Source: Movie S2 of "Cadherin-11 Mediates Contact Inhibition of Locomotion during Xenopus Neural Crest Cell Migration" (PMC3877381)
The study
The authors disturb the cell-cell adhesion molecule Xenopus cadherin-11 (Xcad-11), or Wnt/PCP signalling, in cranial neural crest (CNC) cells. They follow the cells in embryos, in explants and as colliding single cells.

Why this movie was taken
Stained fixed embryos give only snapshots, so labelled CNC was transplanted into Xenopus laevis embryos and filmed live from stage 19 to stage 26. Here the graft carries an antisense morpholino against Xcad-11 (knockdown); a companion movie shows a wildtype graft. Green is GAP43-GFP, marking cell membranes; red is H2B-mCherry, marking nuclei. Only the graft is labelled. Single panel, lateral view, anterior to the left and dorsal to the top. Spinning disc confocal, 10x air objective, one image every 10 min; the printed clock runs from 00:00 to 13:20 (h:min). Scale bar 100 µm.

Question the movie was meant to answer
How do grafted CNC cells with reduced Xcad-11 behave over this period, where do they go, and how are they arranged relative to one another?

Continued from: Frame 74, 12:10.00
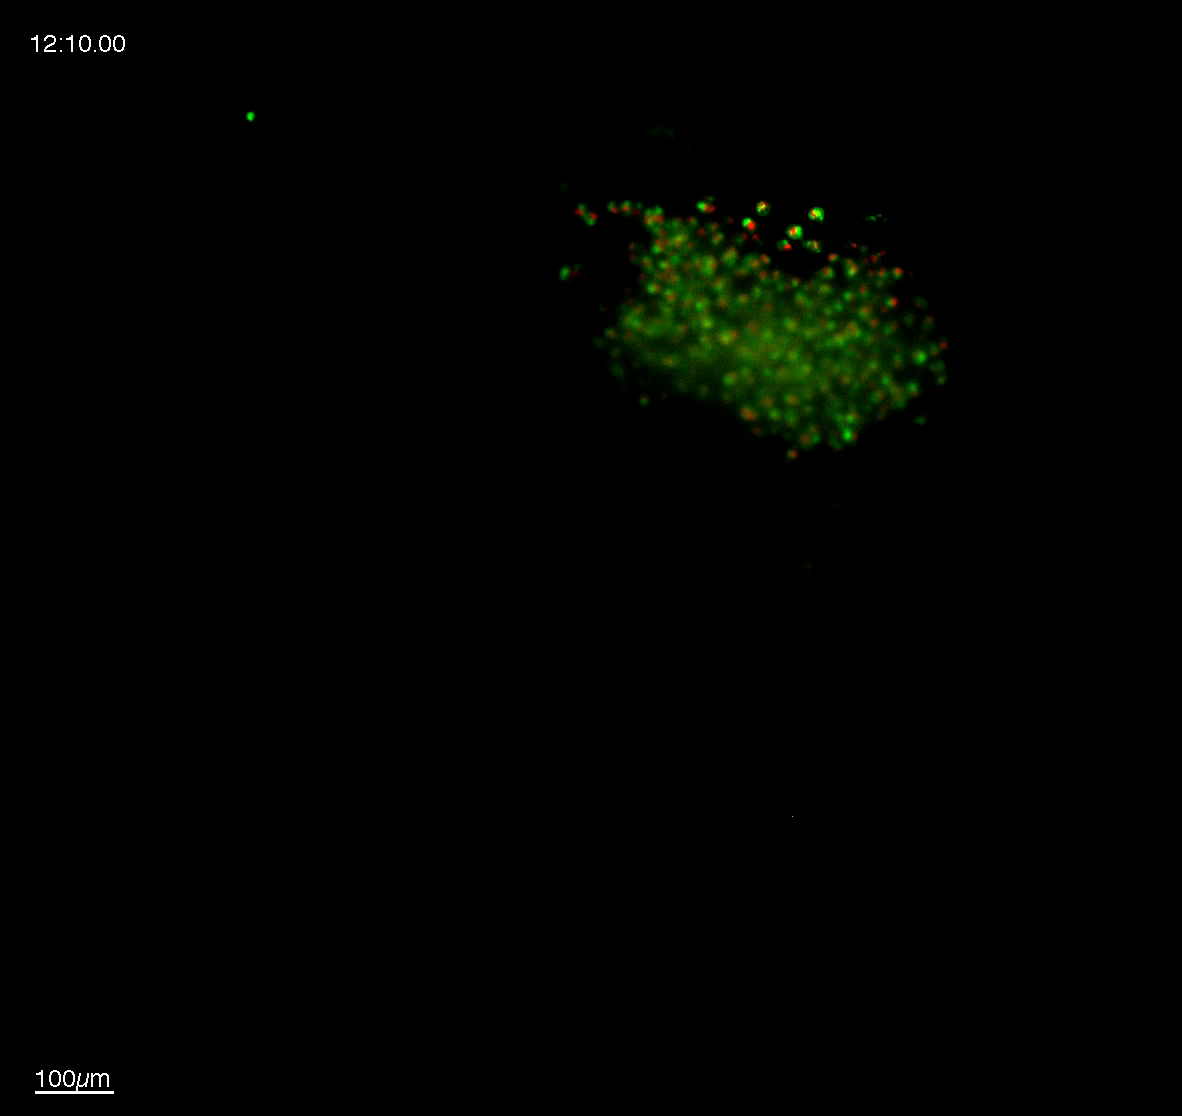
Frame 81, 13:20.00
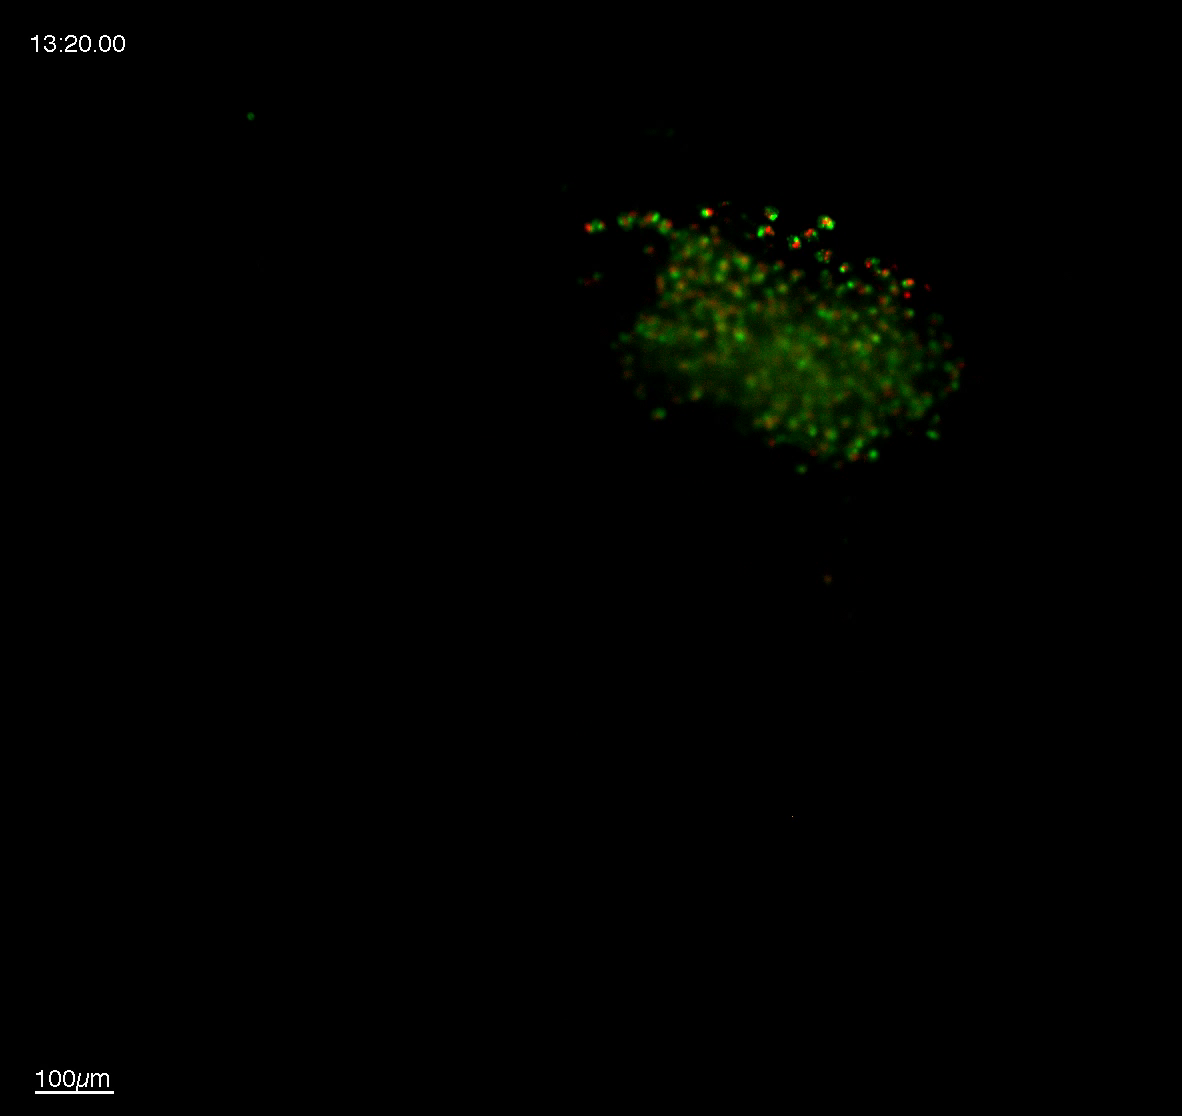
After more than 13 hours the knockdown graft remains a dense sheet, with only a trickle of cells beyond it. Over these 70 minutes the posterior and ventral margins creep about 20–30 µm posteriorly and ventrally, while the anterior-dorsal cells and rounded dorsal cells shift about 15–25 µm the same way. This again fits host movement or deformation with, at most, slow collective crawling.

About 140 µm ventral to the sheet, one cell in the sparse file carries strong H2B-mCherry with GAP43-GFP. It moves only about 30 µm, mostly posteriorly, barely more than the sheet, so its own advance has largely stalled. A second nucleated cell is seen behind it at 12:30. A weaker spot without a clear nucleus lies about 45 µm further ventral by 13:10 and gains another 10 µm or so on the sheet by 13:20, so the front of the file has not entirely stopped, although the spot could be a fragment.

Individual cells can evidently separate and occasionally travel, but they do not become a sustained stream. The companion wildtype graft has three ventral streams by 12:40, so this shortfall is not the normal course. Failed polarisation and poor graft health remain possible causes. Weak traction is another, because in other work Xcad-11-depleted crest rounds up, blebs and adheres poorly to fibronectin (PMC4786774).

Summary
Cranial neural crest normally leaves beside the neural tube and travels ventrally in streams, using transient cadherin contacts and contact inhibition of locomotion. Here the Xcad-11 knockdown graft flattened and spread about 35 µm ventrally in its first hour, healed in over about 2 h, and then held its ground to about 05:40 while edge cells rounded and began to separate. From then on it moved posteriorly and ventrally almost without pause, fastest at the start (about 1.2 µm per minute) and slowing to about 0.35 µm per minute. By 13:20 the whole patch had moved roughly 200 µm posteriorly and 170 µm ventrally. Its dorsal and ventral edges moved similarly, so this was mainly translation rather than streaming. One cell gained about 15 µm on the sheet (06:40–07:20). A sparse file containing nucleated cells advanced ventrally (10:00–12:10), after which its lead cell largely stalled. By 13:20 many separate, nucleated cells lay along the dorsal margin, and the other margins looked looser.

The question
The movie and its wildtype companion answer it in part. The knockdown cells remain mainly in one broad patch, without distinct ventral streams (04:00, 08:30, 13:20). The wildtype graft has a stream about 250 µm long by 02:40, two long streams by 04:00 and three by 09:10. Most knockdown cells stay close together. Some separate as rounded cells at the dorsal and anterior margins, and very few lie ventral to the patch. Reduced Xcad-11 therefore goes with failed streaming despite occasional single-cell release. The patch's shift is not good evidence of migration: at 10:20–10:30 attached and detached cells step ventrally together while stray specks stay fixed, and the wildtype graft once jumps more than 200 µm in the same way, so embryos move in this preparation. The movie cannot show whether contact inhibition failed. In the study's confronted explants, knockdown tissue overlaps its wildtype neighbour far more by 03:45 (about 60% of the knockdown area, against about 10% between wildtype explants), which fits a loss. Other work also reports that Xcad-11-depleted crest rounds up, blebs and adheres poorly to fibronectin (PMC4786774). Single embryos cannot settle the cause; replicates and a rescue would be needed.

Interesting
First, the patch's long axis swings by about 35° between 04:00 and 13:20, but the cells inside turn only about 12°. The rest is shear, with the posterior half sinking further ventrally, and there is little change in size. I am fairly sure of this, not of its cause: host tissue may deform, or the posterior half may crawl faster. Tracking labelled host mesoderm and epidermis beside the graft would separate them.

Second, separated dorsal cells increase from a few at 08:30 to about a dozen at 13:20. They may be poorly integrated, dying or unable to polarise. The wildtype graft also leaves rounded cells and debris dorsally, so they need not reflect the knockdown. Sections, active caspase-3 staining and high-magnification imaging of protrusions would tell, alongside control-morpholino grafts.

Third, the sparse ventral file gains ground at about 0.6 µm per minute and then slows, with one nucleated cell about 140 µm ahead. It may contain deep cells that retained some Xcad-11, or that stalled after losing followers. That it holds whole cells is clear; the explanation is a guess. Deep two-photon tracking, Xcad-11 staining and mosaic rescue could test it.

